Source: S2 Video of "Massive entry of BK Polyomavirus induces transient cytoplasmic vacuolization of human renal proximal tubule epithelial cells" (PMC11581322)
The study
BKPyV persists in kidney tubule cells and causes disease mainly in kidney transplant recipients. A related monkey virus, SV40, makes its host cells fill with cytoplasmic vacuoles. The authors ask whether BKPyV does this in primary human renal proximal tubule epithelial cells (RPTECs), and what role, if any, vacuoles play in the viral replication cycle.

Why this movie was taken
It belongs to a time-lapse series comparing infectious doses (MOI 0.1, 1, 10 and 200) and mock infection. Here RPTECs were infected at MOI 10 (10 infectious units per cell); the standard protocol removes the inoculum after 2 h. Grey is widefield oblique contrast, showing cell shape and texture. Green is CellTox Green, a DNA stain that cannot cross intact membranes and so marks only dead or damaged cells. Single panel, cells kept at 37°C. One image every 30 min, from 3 to 96.5 hours post-infection (hpi, printed top left). Scale bar 50 µm.

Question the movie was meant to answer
Do vacuoles and cell death appear after infection at this dose, when and in which cells, and how are the two related in time and space?

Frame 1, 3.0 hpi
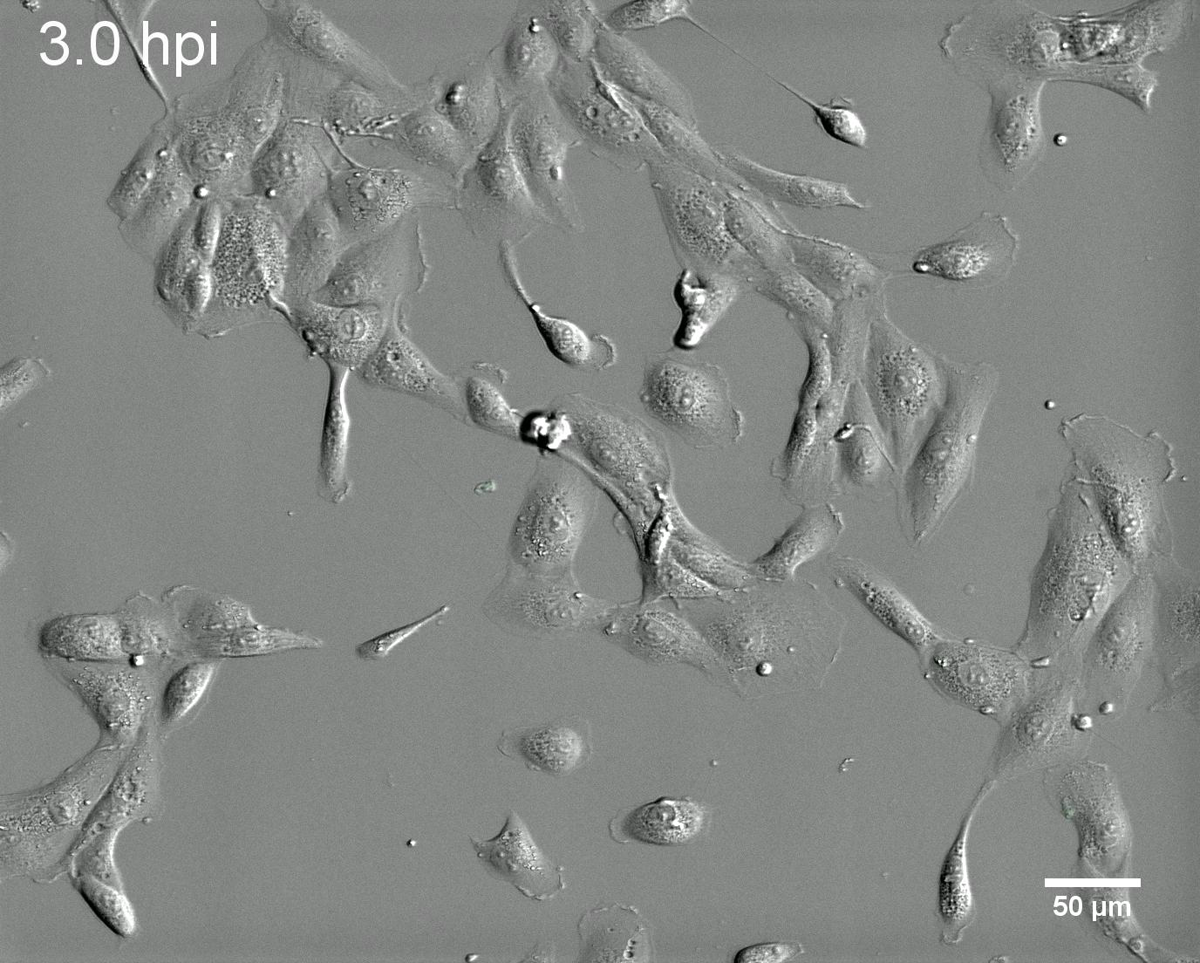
These are primary human proximal tubule cells, the epithelium that reabsorbs filtrate in the kidney and a natural reservoir of BKPyV. In other work, BKPyV's capsid protein VP1 binds gangliosides, and the virus is endocytosed and carried to the ER over roughly half a day. It then reaches the nucleus, makes T antigen by about a day and new virions by about two. At 3 hpi most incoming virus is therefore probably still in endosomes, with no viral genes expressed. The experiment asks whether this dose makes the cytoplasm vacuolate, either early from incoming particles or late from progeny, and whether vacuolated cells are the ones that die.

For now the cells look viable. They form loose islands with open space between them, spread flat with clear nuclei and nucleoli, and many have thin ruffled lamellipodia or long tails typical of motile epithelial cells. CellTox Green marks almost nothing beyond faint specks, so membranes are intact; even the few bright, rounded clumps exclude it. The cytoplasm is not uniform, however: several cells carry perinuclear granules or small vesicles, and one in the upper-left island is packed with them. Without the mock or earlier frames, I can't tell whether these are ordinary endolysosomes or lipid droplets, or an early response to virus, so they set the baseline for judging later vacuoles.

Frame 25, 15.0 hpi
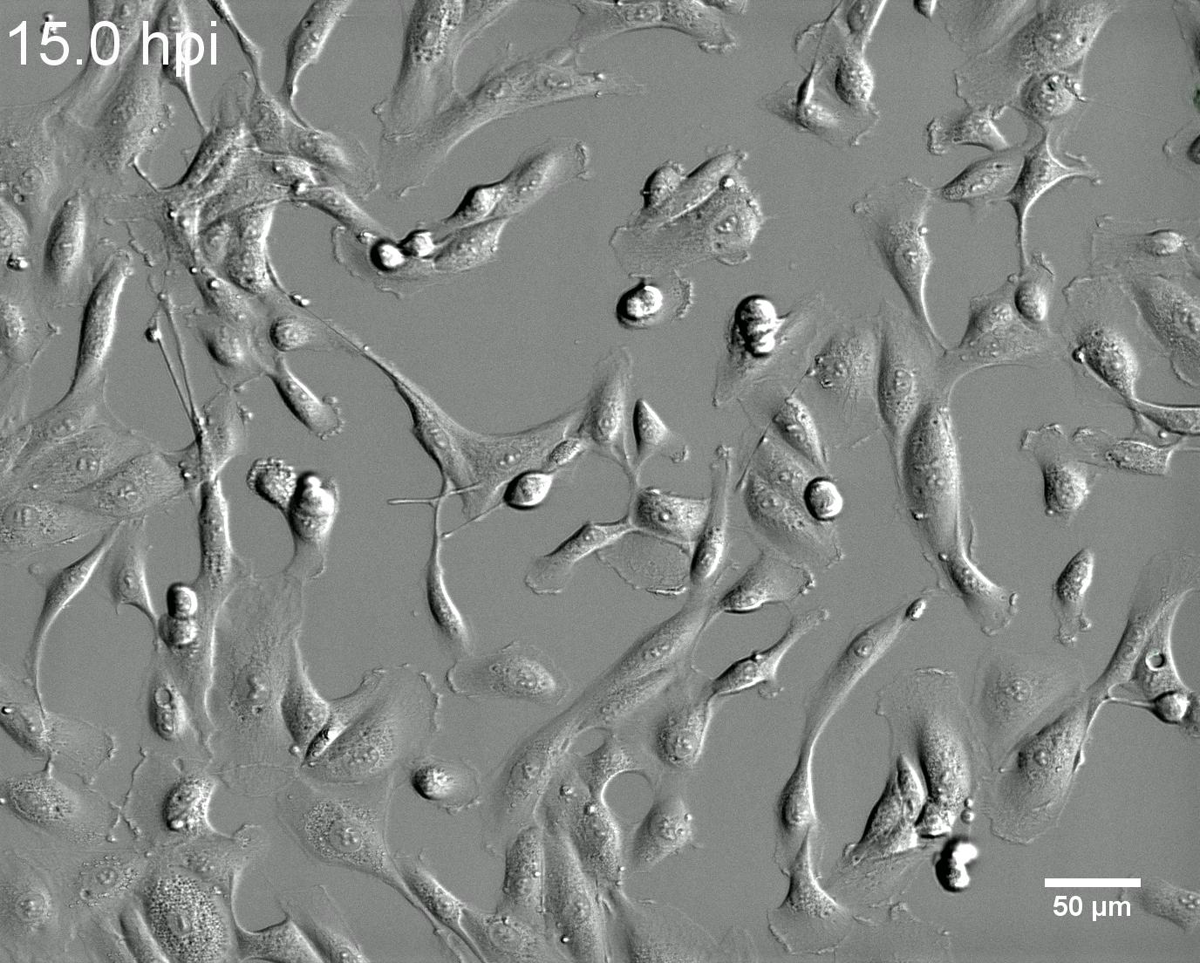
The infected cells spent these twelve hours moving and probably dividing, with no sign of mass vacuolation or death. The loose islands broke up and re-formed as the cells crawled, becoming more elongated and filling much of the formerly open ground. Bright, rounded cells appeared repeatedly, several as tight, equal pairs, which suggests late mitosis. They exclude CellTox Green, so they are not permeable corpses, though early apoptosis can't be ruled out for every single one. The only dye seen is a body cut by the right border around 14–16 hpi. Division probably contributes to the crowding, along with cells migrating in from outside the field.

No wave of vacuoles followed virus entry. Most cytoplasm remains finely granular, and a heavily granular cell near the lower left resembles the one seen at 3 hpi. An occasional cell holds one or a few large, round vacuoles, but these are scattered and too rare to attribute to virus. If entry follows the usual timetable, incoming virus is now probably reaching the ER, so this interval argues against widespread early vacuolation by incoming particles at this dose. It says nothing about much higher doses: in the MOI 200 movie of the same series many cells are foamy at 7–15 hpi.

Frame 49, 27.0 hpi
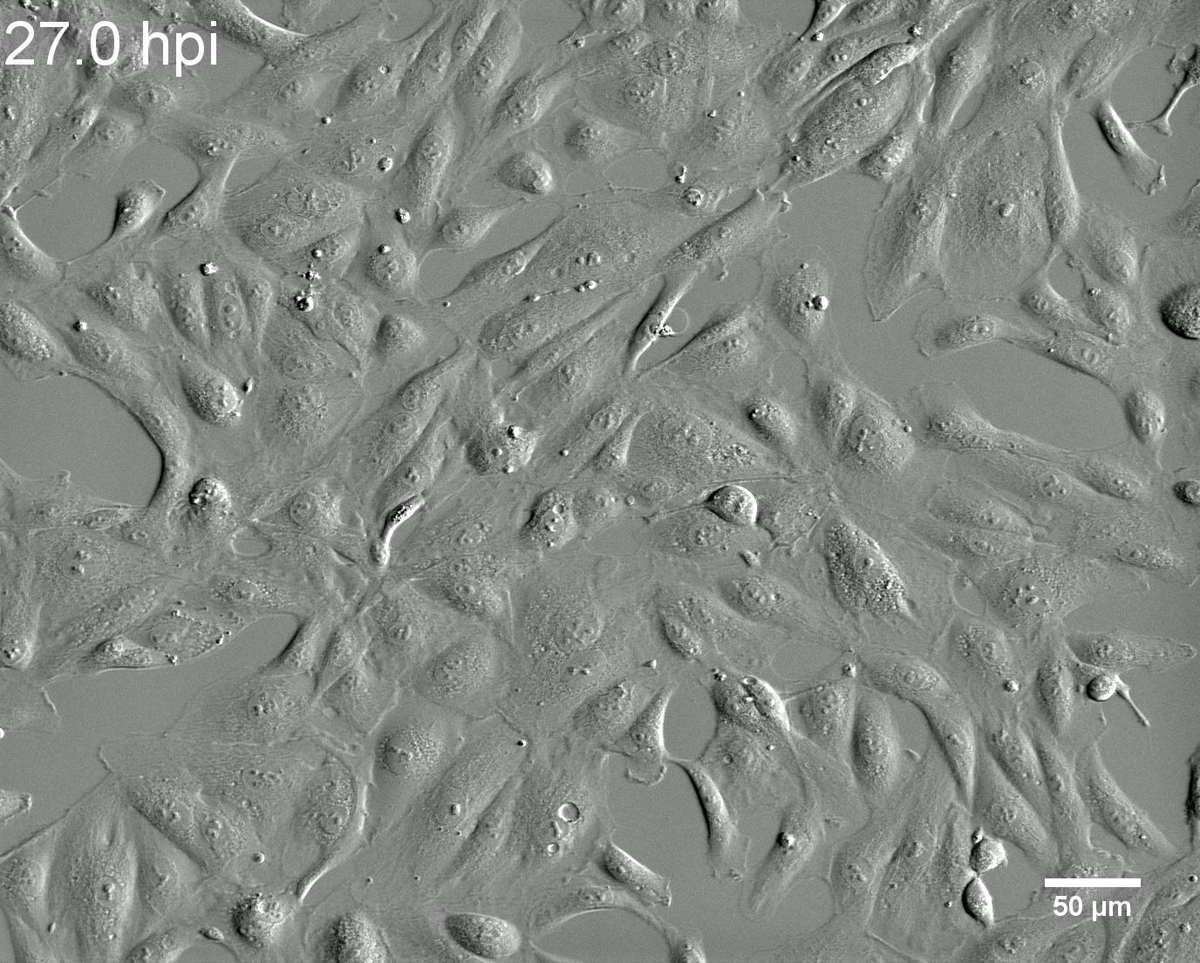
The infected cells are closing into a nearly continuous sheet, so they can still crawl, spread and divide a day after infection. Scattered, elongated cells met, flattened against one another and partly aligned, leaving only a few smooth-edged gaps. Paired rounded cells kept appearing, including one pair near the lower right now, so division probably continues alongside migration.

By the usual timetable, T antigen should now be appearing in many nuclei. In other work it inactivates pRb and pushes cells toward S phase, but these cells were already proliferating before that, so their growth can't be credited to the virus without the mock.

Vacuolation is still sporadic: a cell below the centre holds two or so large, round vacuoles and a few neighbours are coarsely granular, while most cytoplasm stays fine. CellTox Green is essentially absent, even from the small refractile fragments lying on the sheet. Early viral gene expression, if under way, therefore causes neither widespread vacuoles nor membrane rupture here; a late, progeny-linked effect remains untested.

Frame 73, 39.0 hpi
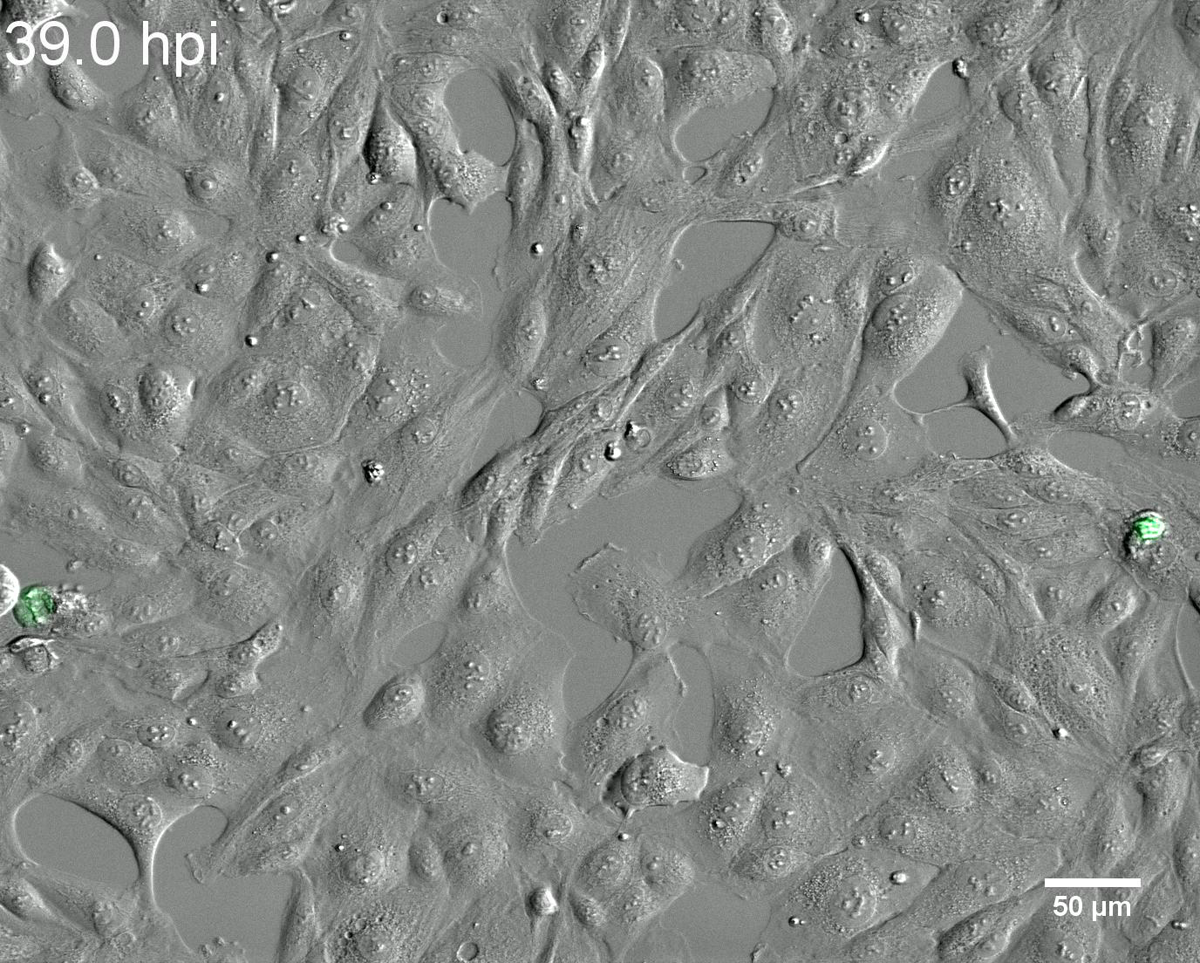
The first cells lying well inside this field have now lost membrane integrity, but the infected sheet as a whole is still alive, motile and largely unvacuolated. CellTox Green fills one cell at each side of the field, both marked by 36 hpi; before that, dye was seen only in a body at the top right corner around 32–33 hpi. The left-hand cell was still spread and finely granular at 35.0 hpi and had collapsed and filled with dye by 35.5 hpi, so its barrier failed within half an hour and no obvious vacuolation preceded it. With so few corpses, viral killing can't yet be separated from ordinary culture death.

Vacuoles and death are so far uncoupled in the other direction too: the large vacuole noted below the centre at 27 hpi persists near the lower edge, in a cell that still excludes the dye. The sheet hasn't simply sealed, because cells keep pulling apart and re-covering gaps, including a large one that opened near the centre.

By the usual timetable, nuclei are probably replicating viral DNA and beginning to make VP1, with little progeny released, so the test of a late effect lies ahead.

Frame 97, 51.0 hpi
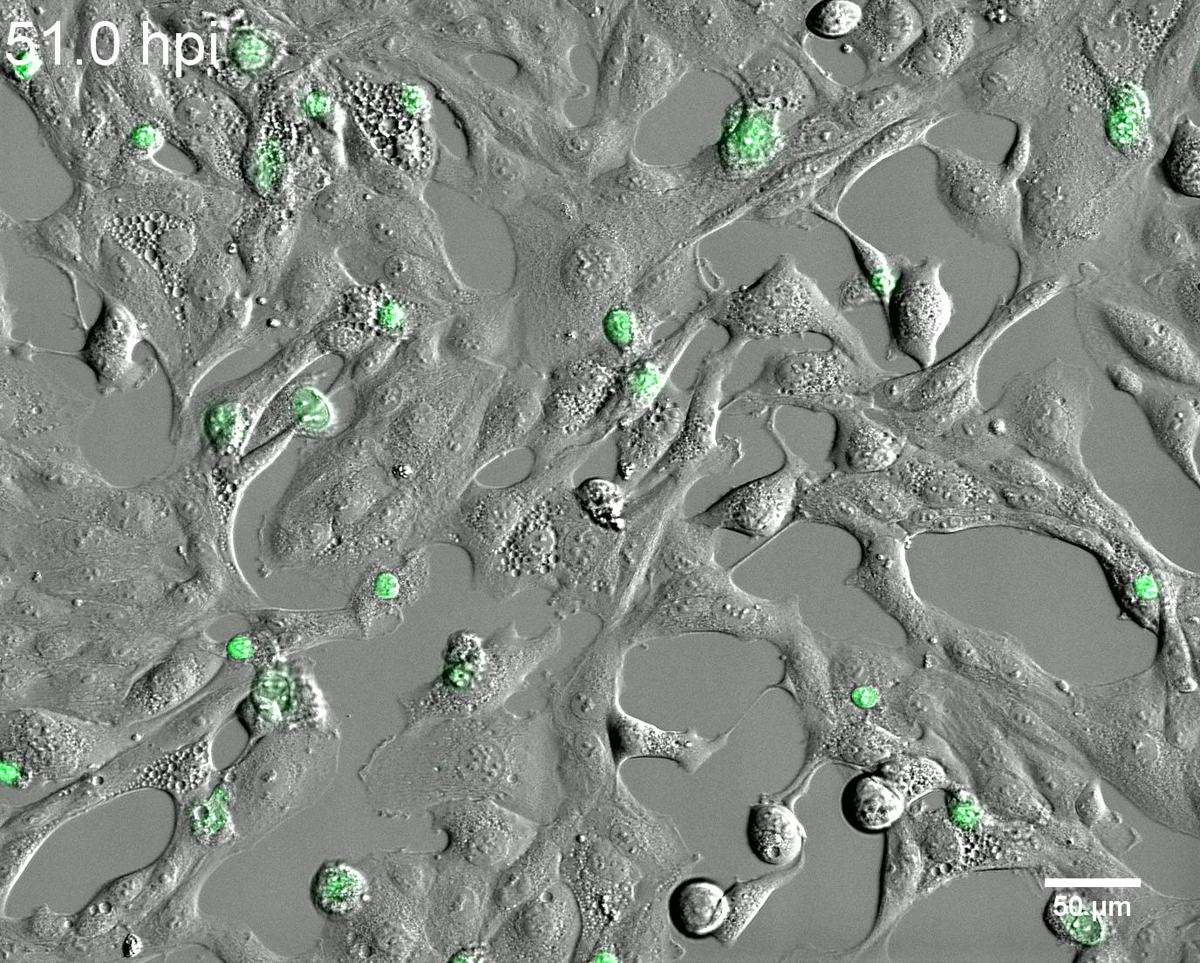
The infected sheet has entered its lytic phase, and vacuoles have appeared as patches in cells that still exclude the dye, mostly beside recently dead ones. Ruptured cells rise from two at 39 hpi to about 25–28 now, fastest after 45 hpi. The early corpses showed no obvious vacuolation beforehand, so death doesn't require it.

The clearest sequence is at lower left. By 44.0 hpi a small new corpse lies against a CellTox-negative neighbour that already holds small vesicles; that neighbour is plainly foamy by 45.5 hpi and packed with vacuoles up to about 10 µm wide by 48.0. It then pulls off its surroundings, shrinks by 49.5 hpi and is permeable at 50.0, so a vacuolated cell can go from foam to rupture in about five hours. At lower right a corpse likewise precedes coarse vacuoles in an intact neighbour. At upper left, however, one of the foamiest cells vacuolated from 46–47 hpi beside a rounded cell that was still dye-negative, so direct contact with a ruptured cell isn't strictly needed.

The timing fits the first burst of progeny. Lysing cells probably expose neighbours to very high local doses of virus, whose VP1 may drive vacuolation by binding gangliosides; in SV40-infected monkey cells, released progeny binding to GM1 does this [PMC4807364]. Cell debris or the neighbours' own late infection could also contribute. Survivors are retracting, widening the gaps.

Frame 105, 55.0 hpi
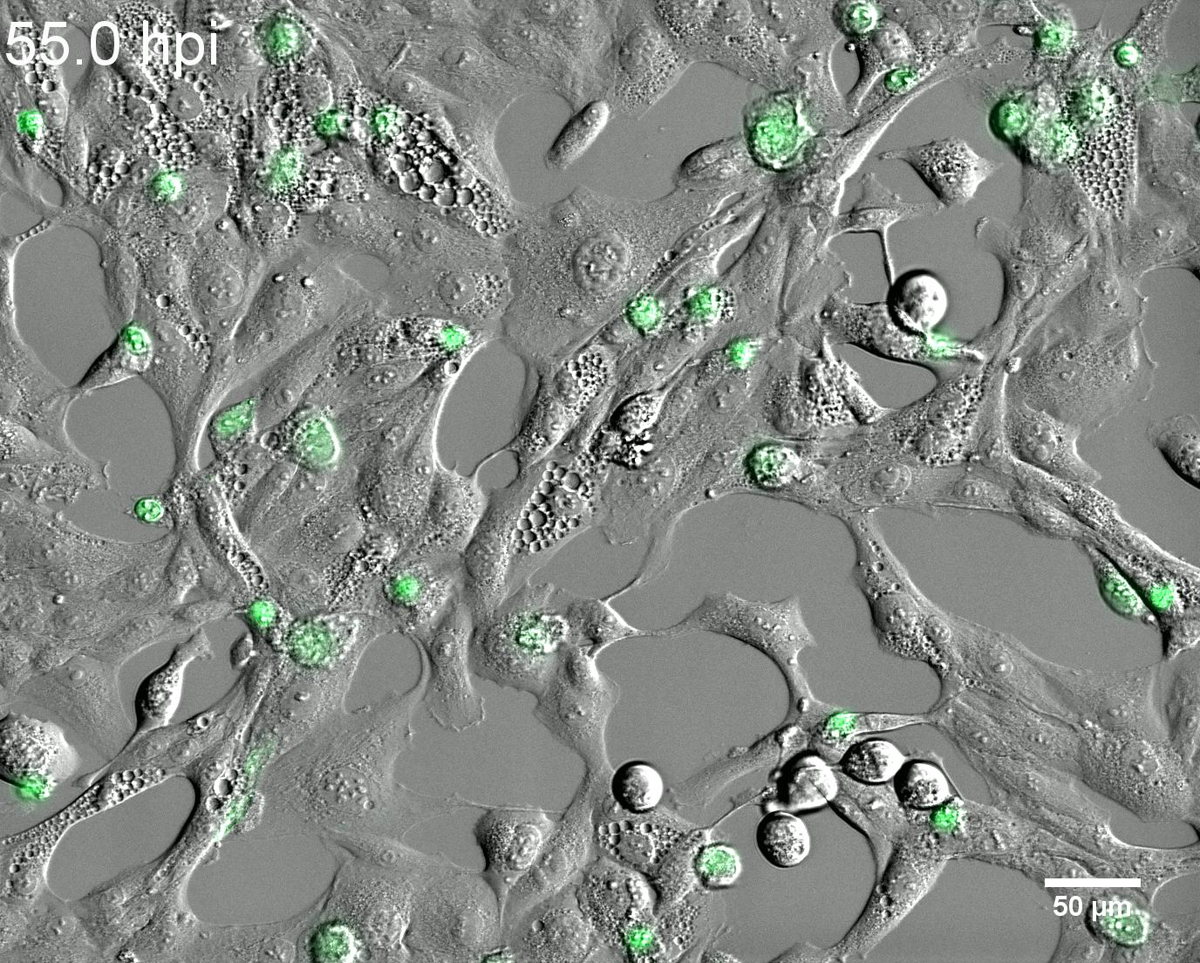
Vacuolation is deepening and spreading in living cells around the established death foci. In the upper-left patch, vesicles present at 51 hpi have swollen into vacuoles, some over 10 µm wide. A cell near the centre went from a perinuclear rim of small vesicles to large packed ones in about four hours, still excluding CellTox Green. Fluid influx, fusion or both could enlarge them; half-hour sampling can't distinguish these. At upper right, fine foam was already visible by about 52 hpi beside an older corpse, and became conspicuous by 53.5 hpi as several new corpses gathered there, matching the earlier association without proving cause.

Ruptured cells have risen from roughly 27 to about 40, and death can apparently bypass foaming: a smooth, rounded cell near the lower edge was sealed at 51.0 hpi and permeable at 51.5. The cell beside it, with only small vesicles then, held coarse vacuoles by 53.5 hpi, the same local order as elsewhere.

Rounding doesn't mean immediate rupture. Right of centre, a tapered, granular cell balled up by 52.5 hpi against an older corpse and still excludes dye, as do several round cells at lower right. Such late round cells look moribund rather than mitotic, though none has divided or ruptured yet to settle it.

At lower left, the foamy cell that ruptured at 50.0 hpi stays compact and dye-positive; below it, an older corpse has smeared into a streak beside vacuolated cells that appear sealed.

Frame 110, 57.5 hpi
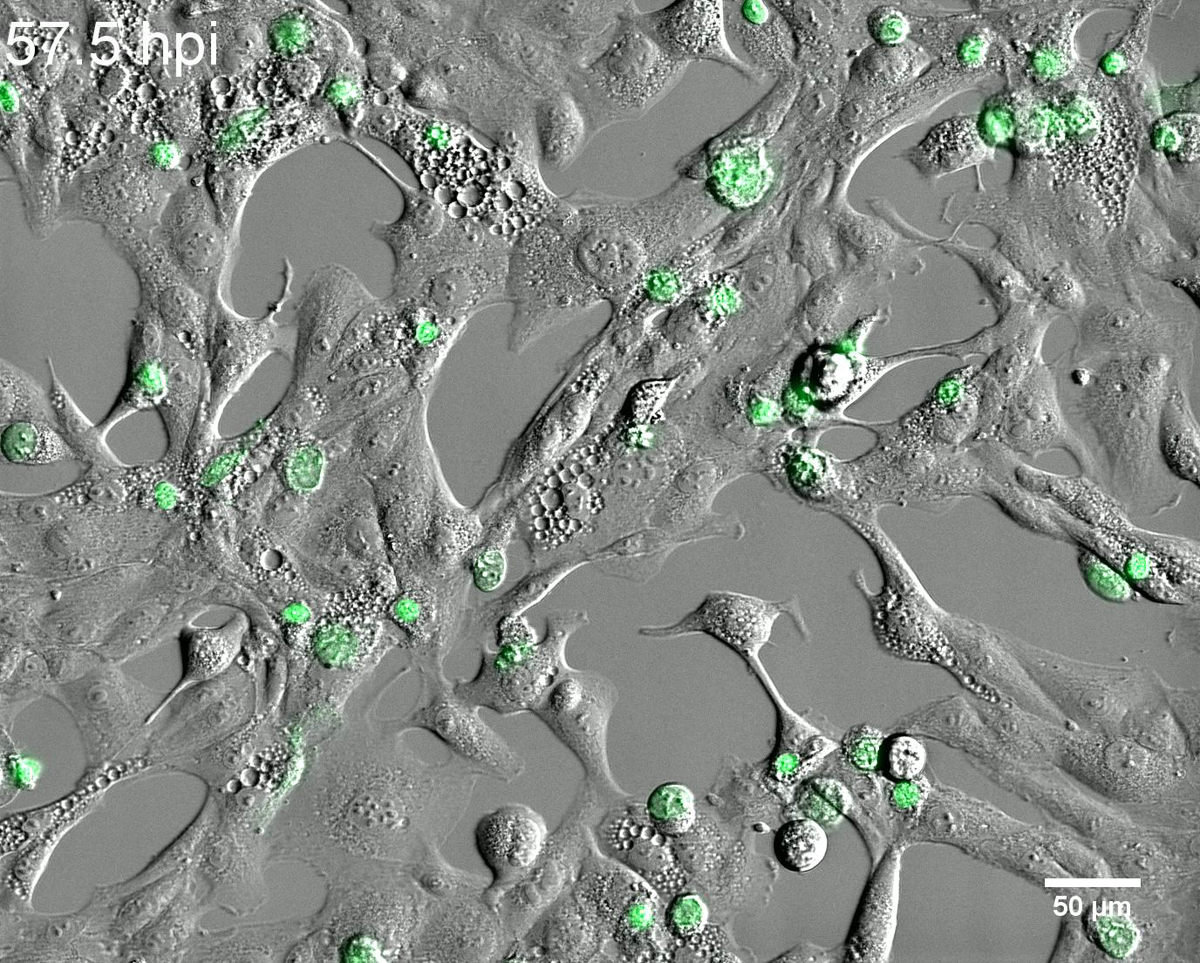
More vesiculated cells are now dying, so cytoplasmic change followed by rupture is no longer a single case. Right of centre, two coarsely granular neighbours, both dye-negative at 55.0 hpi and close to older corpses, pulled in their edges by 56.0 hpi and had CellTox-positive nuclei by 56.5 hpi; the left one then condensed to a compact ball. Retraction before permeability suggests that cytoskeleton or adhesion fails first, though the death pathway is unknown.

Three of the five rounded cells at lower right have also ruptured, strengthening the view that these late round cells are moribund. Visible corpses now number about 47–50.

Yet vacuolation isn't immediately lethal: the largest foamy cells at upper left and centre still appear dye-negative. At lower left the vacuoles lie beside the smeared old corpse, in cells without a clear dye-filled nucleus of their own. Foam at upper right looks finer, perhaps from vacuole shrinkage or overlap with neighbours. Survivors still crawl, closing one gap near the top while a larger one opens at upper left.

